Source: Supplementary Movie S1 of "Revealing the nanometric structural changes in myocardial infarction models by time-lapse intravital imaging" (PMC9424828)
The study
The authors develop two-photon imaging of the beating heart in living mice, combining surgical exposure of the left ventricle, a mechanical tissue stabilizer and triggering of the scanner by the electrocardiogram (ECG), to look at heart muscle cells at subcellular scale in normal and infarcted hearts.

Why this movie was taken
It is the starting comparison for the method, recorded in a living mouse on a conventional two-photon microscope without the stabilizer; ECG synchronisation is not mentioned for it. The mouse heart typically beats about 6–8 times per second, and the animal also breathes. Red is di-2-anepeq, a membrane dye injected into the tail vein to label cardiomyocytes. Single panel, one channel. Scale bar 100 µm. The printed clock reads 11.200 s in the first usable frame and 19.400 s in the last; the frame interval is not stated. Many file frames are repeats.

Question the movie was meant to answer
How does the labelled tissue look, and how does its position vary between frames, when the heart is imaged without a stabilizer?

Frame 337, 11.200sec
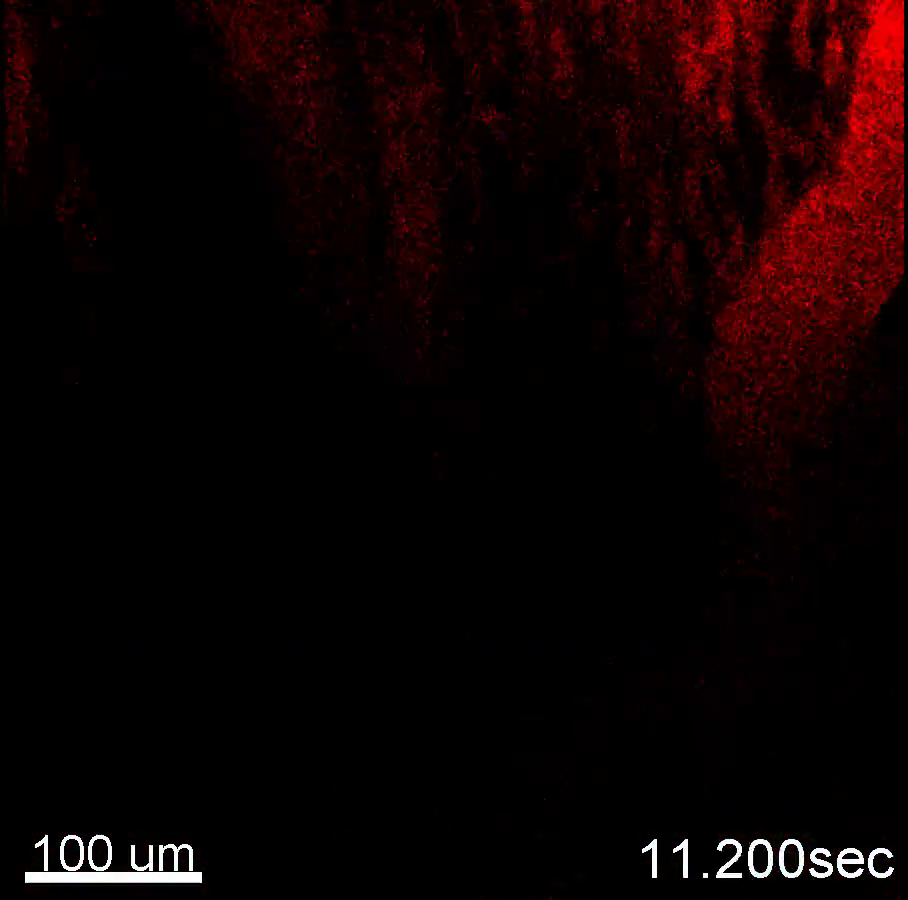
The left ventricular wall of a living mouse is built from rod-shaped cardiomyocytes, joined end to end in aligned sheets and fed by a dense capillary bed. With each beat, an action potential sweeps through the cells, calcium release makes the sarcomeres shorten, and the wall thickens and twists before relaxing. At 6–8 beats per second, one cycle lasts only about 125–170 ms, and breathing adds a slower displacement. Di-2-ANEPEQ reaches the muscle through the blood and inserts into plasma membranes; in well-resolved heart muscle it would be expected to mark the sarcolemma and T-tubules. Here it serves as a structural label, and the movie asks how far an unrestrained heart carries that labelled tissue between frames.

At this moment only part of the wall lies in the focal plane. Roughly parallel streaks, some 15–30 µm wide and separated by dark gaps, probably follow the myofibre direction, but no cell outlines or T-tubules can be resolved. A brighter, broad band beside them could be a dye-filled coronary vessel or more strongly labelled tissue. The rest of the field is nearly dark, probably because the curved wall lies above or below focus there, or moved out of it during the scan. One frame cannot give the beat's phase.

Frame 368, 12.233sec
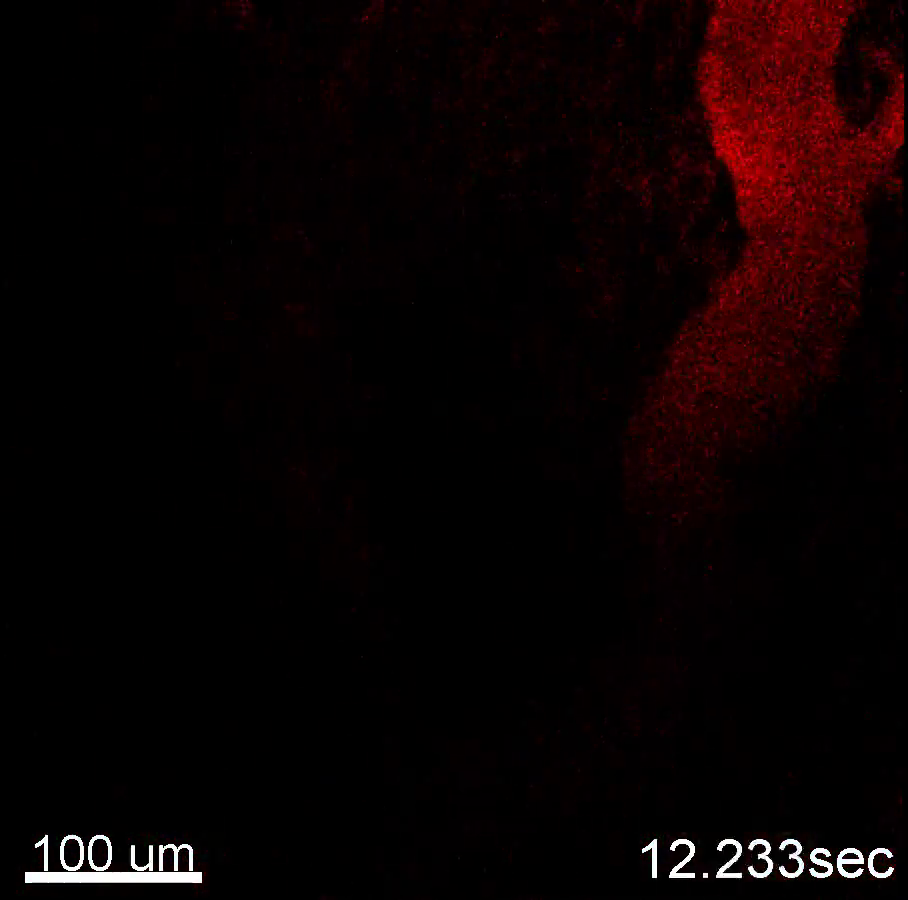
The unrestrained ventricular wall moves on two clocks. Its tissue fades and returns about every 0.13–0.17 s (losses near 11.32, 11.47, 11.63, 12.10 and 12.23 s), six to seven times a second, which matches the expected heartbeat. On top of this, one larger excursion from about 11.67 to 11.90 s carries the wall much farther. That is probably a breath, although no breathing trace confirms it.

The beats sway a smooth-edged tube, roughly 80 µm wide, that meets a second branch in a V; by 11.53 s it has moved about 65 µm. Its even filling and branching settle the earlier doubt in favour of a dye-filled coronary vessel. During the large excursion, muscle with parallel streaks fills the field, and by 11.83 s a broken margin with emptiness beyond crosses it, probably the epicardial surface. Vessels and streaks are back at 11.90 s, and near-darkness follows at 11.93 s.

This order gives depth. The surface lies at one end of the sequence and darkness at the other, with muscle and then the vessels between. In the dark moments focus is therefore probably too deep, rather than the dye lost. The V seems to lie beneath the outermost muscle. In embryonic mice subepicardial vessels form veins and intramyocardial ones arteries (PMC4124867), so it could be either.

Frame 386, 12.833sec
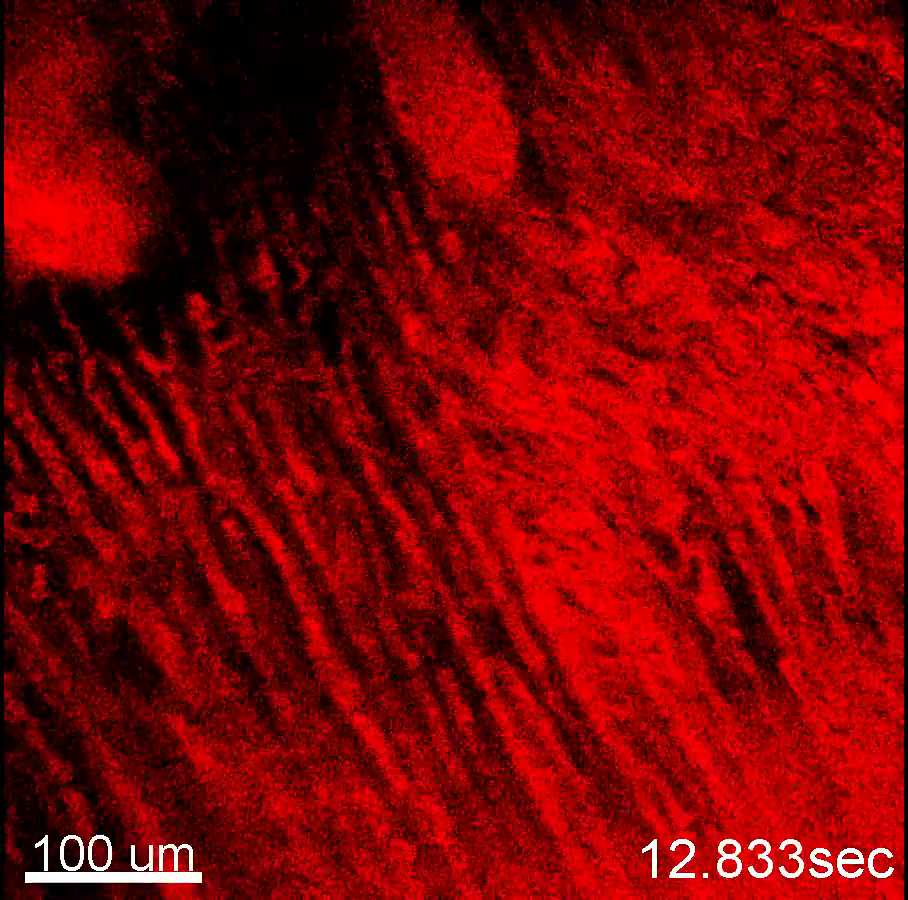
The loose ventricular wall goes on swinging in and out of focus about every 0.13–0.17 s, then makes another large excursion, roughly 0.9 s after the last. Only the large vessel is dimly visible at 12.53–12.57 s. By 12.63 s fork and muscle fill the field, and by 12.77–12.80 s the fork has given way to muscle and a fine mesh ending at a broken margin with emptiness beyond, probably the epicardial surface. Focus thus climbs from deep tissue to the surface and by 12.83 s has started back. This makes the near-darkness the deep end of the swing, where a thick, strongly labelled vessel would outlast the muscle.

The quick rhythm fits the heartbeat, and the slower excursion probably a breath. In mouse hearts held by a probe, breathing likewise moved tissue mainly in depth (PMC6079295).

At 12.83 s parallel strands about 15–25 µm apart fill much of the field. That spacing suits rows of cardiomyocytes, with label along their borders, in the sarcolemma and in capillaries between them. The neighbouring fine-textured region may be muscle at another depth or fibre angle, though motion during scanning can bend structures too. T-tubules remain unresolved.

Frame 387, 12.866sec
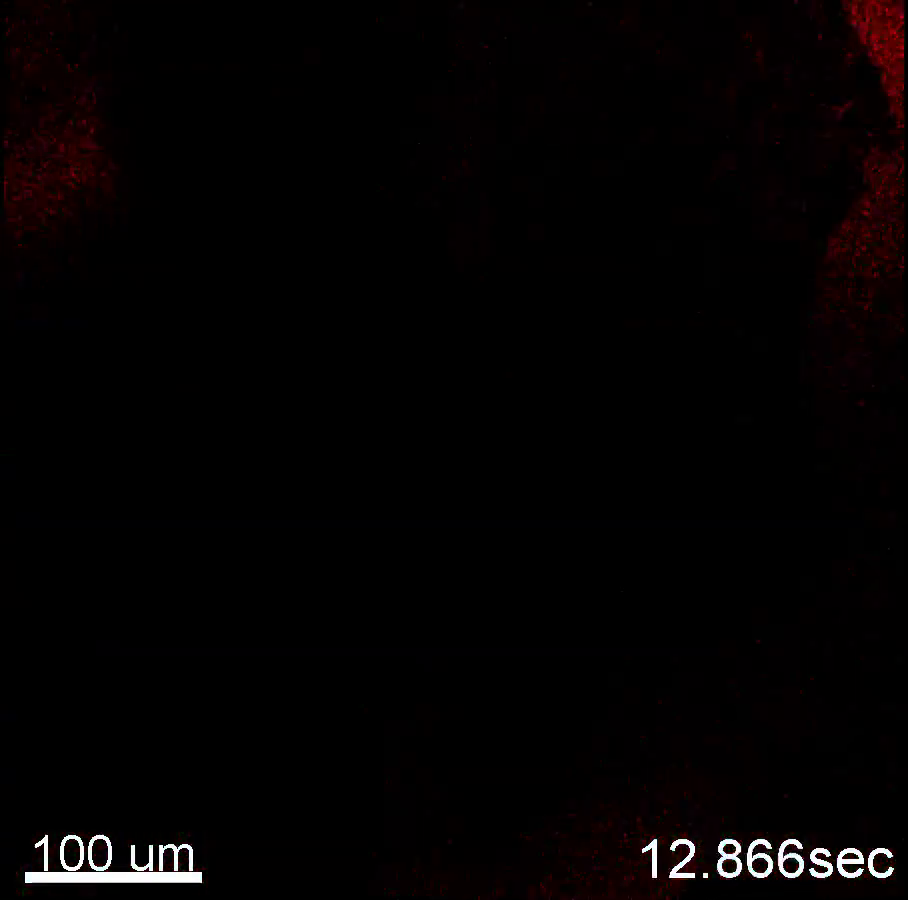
The beating ventricular wall has left the focal plane almost completely within 33 ms, roughly a fifth to a quarter of an expected cardiac cycle, as it swings back from the large excursion. Breathing normally moves tissue more slowly, so this jump favours the heartbeat as its main driver: either contraction thickening and twisting the wall, or rapid recoil during filling. Without an ECG the two cannot be told apart, and breathing may still set the baseline depth.

The muscle strands vanish, while the strongly labelled patch near the dark area fades but stays within about 20 µm of its former place. That points to a mostly axial shift there, probably with tilt, since smooth-edged, vessel-like structures appear at the opposite margin. The surface and its outer muscle were in focus just before and only vessels remain, so focus has probably passed below them into the wall. Di-2-ANEPEQ is voltage-sensitive, but such responses are typically a small fraction of its signal, far too little to explain this loss.

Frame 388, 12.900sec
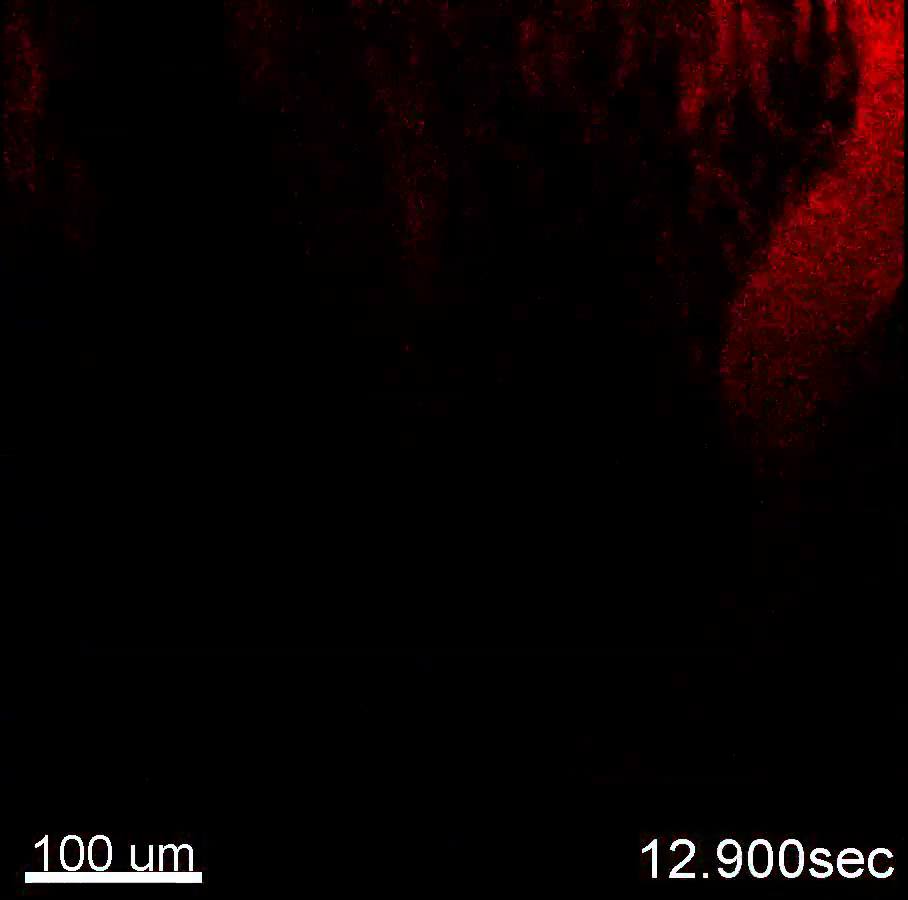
The ventricular wall is already swinging back through focus, 33 ms after nearly leaving it. The large vessel's curved wall has moved some 50–60 µm across the field and 20–40 µm along it, about 2 mm/s if this is the same vessel. Such speed again favours the heartbeat over breathing, although its phase remains unknown. The wall therefore slides sideways as well as changing depth.

The vessel occupies more of the field because it moved in, not because it dilated: its width is still roughly 80 µm, allowing for motion during the scan. Its evenly labelled interior suits a blood-filled lumen, with dye probably in plasma or on blood-cell membranes. Faint parallel strands, about 20 µm apart, reappear beside its upper part, while its lower end fades and tissue farther down is lost. The wall therefore probably returns tilted, so only part of the muscle re-enters focus.

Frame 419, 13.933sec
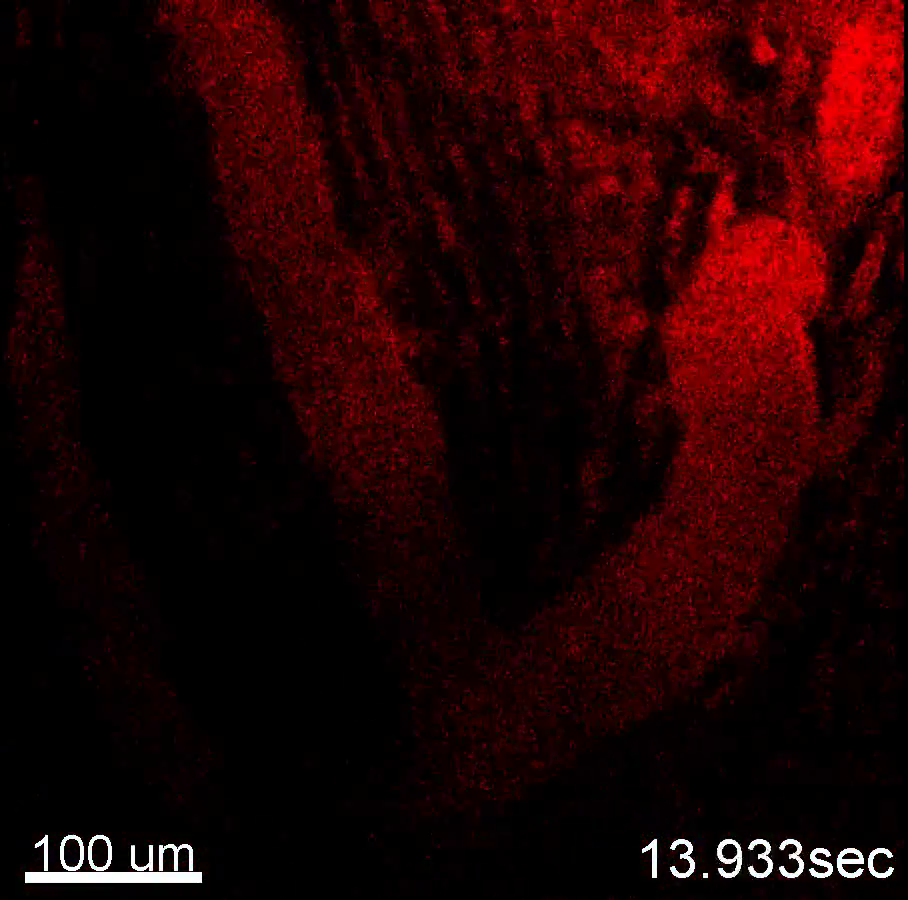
The loose ventricular wall moves on two time scales. Losses of focus at 12.87, 13.03 and 13.20 s lie 167 ms apart, about one expected beat, and views at matching points of these beats show the same vessel drifting some 80 µm sideways in all. That is about 0.25 mm/s, far slower than the earlier 2 mm/s jump, and is probably breathing; no ECG or breathing trace confirms it.

The wall then makes a very large excursion. The V and muscle fill the field at 13.40 s, a mesh and the heart's margin cross it by 13.43 s, and at 13.50 s most of the field is empty, with only a strip of tissue and scattered fragments left. The focal plane has probably passed outside the epicardium there. Tissue refills the field by 13.60 s, vessels and muscle are back at 13.63 s, only a dim vessel remains at 13.70 s, and the V returns by 13.77 s. Surface at one end of this order and dim vessels at the other place the V below the outer muscle. Between 13.77 and 13.93 s it shifts about 60 µm, with another brief loss at 13.87 s.

One limb ends bluntly with a bright segment just beyond, probably where the vessel arches through focus. Thin labelled lines, about 15–20 µm apart, flank broader dark bands, fitting the borders and capillaries of weakly labelled cardiomyocyte rows.

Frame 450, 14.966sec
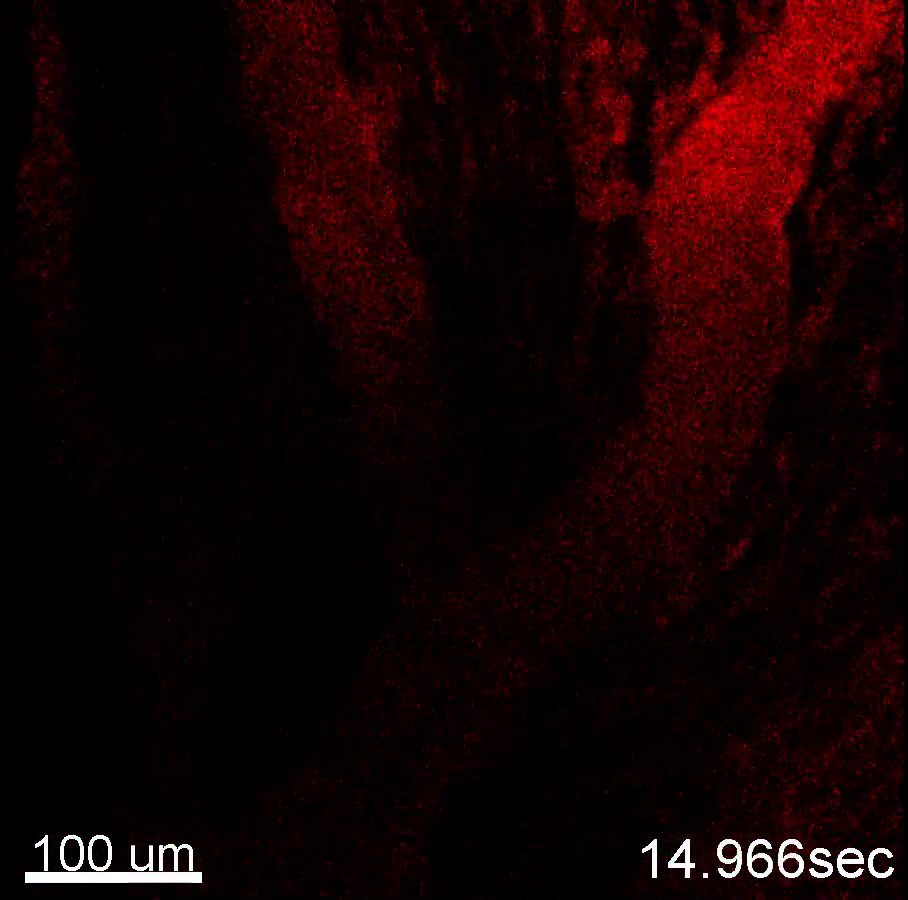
The loose wall makes another large excursion, while its quick swings begin to lengthen. The tissue dims at 14.03 and again at 14.23 s, 0.2 s apart, against 0.13–0.17 s before. After near-darkness at 14.73 s the fork takes until about 14.87 s to fill in and is still visible at 14.97 s. The heart is probably slowing, though only an ECG could confirm it.

The excursion starts about 1.07 s after the last one, which itself followed the one before by 0.73 s. Muscle and vessels flood back at 14.43–14.47 s, a mesh bounded by the probable epicardial surface follows at 14.53–14.57 s, and at 14.63 s the fork reappears some 200 µm from its 14.47 s place. It ends about 60–80 µm from its 13.93 s position. Breathing remains the likely cause, with beats making its timing uneven.

These passes section one vascular tree at different depths. By 14.10 s the bluntly ending limb joins the bright segment beyond it, confirming that the vessel passes out of focus rather than ending. At 14.63 s a thinner vessel meets the trunk below the fork in a second V; it could be a venous tributary or an arterial branch, since flow is not visible. At 14.47 s, fine parallel lines between vessels lie oblique to streaks across the fork, suggesting different fibre layers. The bright recovery again argues against dye loss.

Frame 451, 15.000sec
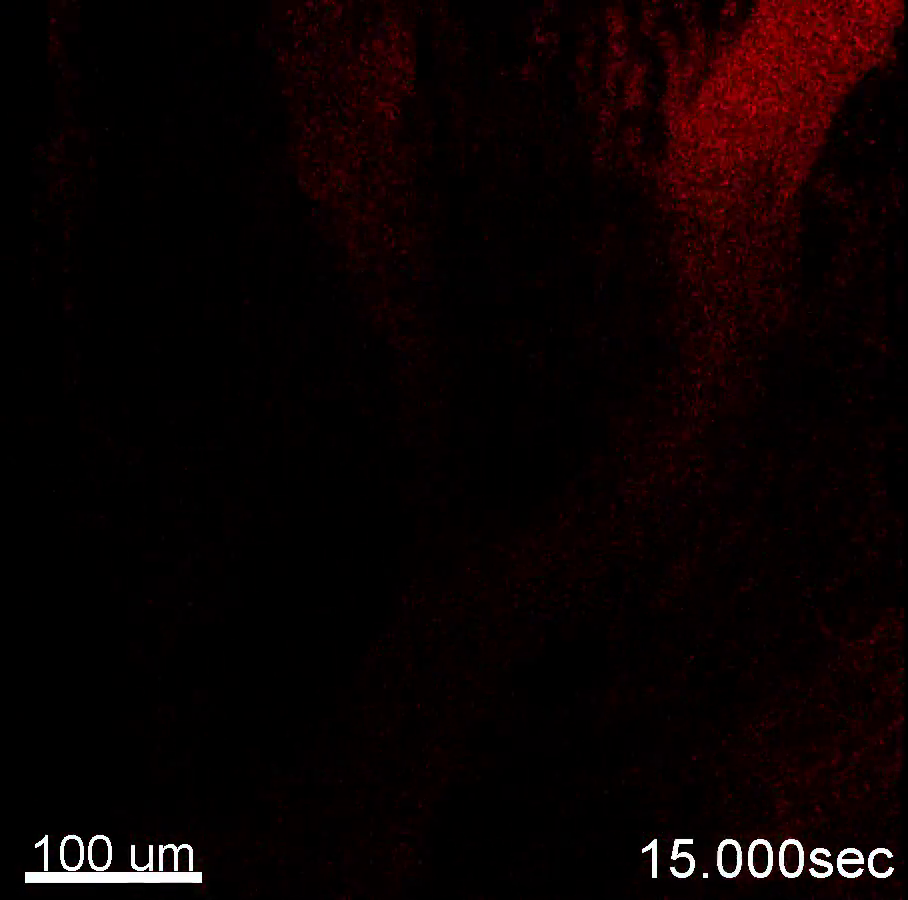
The ventricular wall is leaving focus again, more gently than in the jump at 12.87–12.90 s. In 33 ms both vessel limbs and the thin outlying vessel shift about 10–15 µm the same way, and the edge of the fork's main trunk also moves some 20 µm along its length. That is roughly 0.3–0.7 mm/s, between the slow drift and the fast jump seen earlier. The fading has run smoothly since about 14.90 s, so this looks like a slow part of a lengthened cardiac cycle, perhaps with breathing added.

The loss is graded. The lower trunk, the deeper-fading end of the other limb and the fine muscle or capillary texture beside them dim, while the limb above the fork stays bright. Focus is therefore probably sinking deeper into a tilted wall, with no dye lost. The trunk looks slightly narrower, which fits a plane cutting it off-centre, or weaker signal at its edges, better than vessel constriction.

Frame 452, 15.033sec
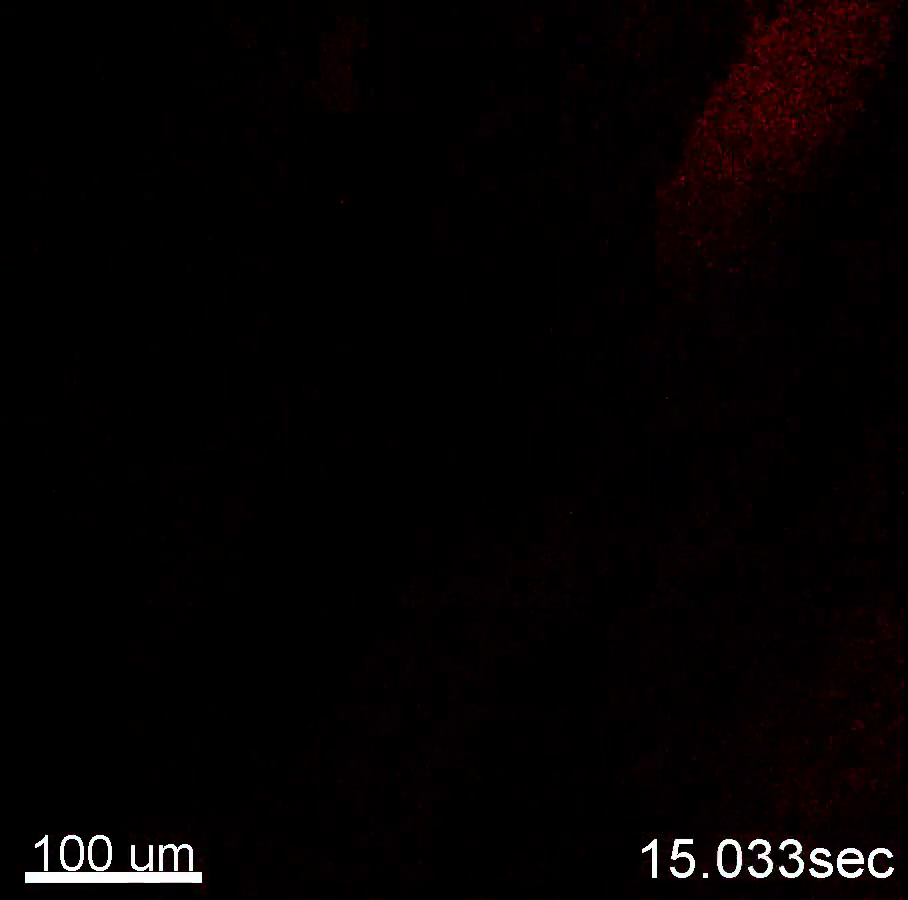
The ventricular wall keeps leaving focus, and the loss is now nearly complete. In another 33 ms the trunk below the fork and the fine muscle or capillary texture disappear, the second limb shrinks to a faint patch, and even the limb above the fork dims strongly. That limb shifts only about 10–30 µm, so this step is mainly a change in depth. From the full view near 14.87 s the fade has taken about 0.17 s, as long as a whole beat earlier in the record. A slowed beat would explain this, but a breath added to it is not excluded.

Muscle fades before the large vessel, as at 12.53 s. In the large excursions the epicardial surface appeared at the opposite end of the sequence, beyond the muscle, so focus here is probably too deep. The vessel's depth, thickness and strong label would all help it outlast the muscle. Faint tissue at the opposite margin changes much less, again suggesting tilt rather than dye loss.

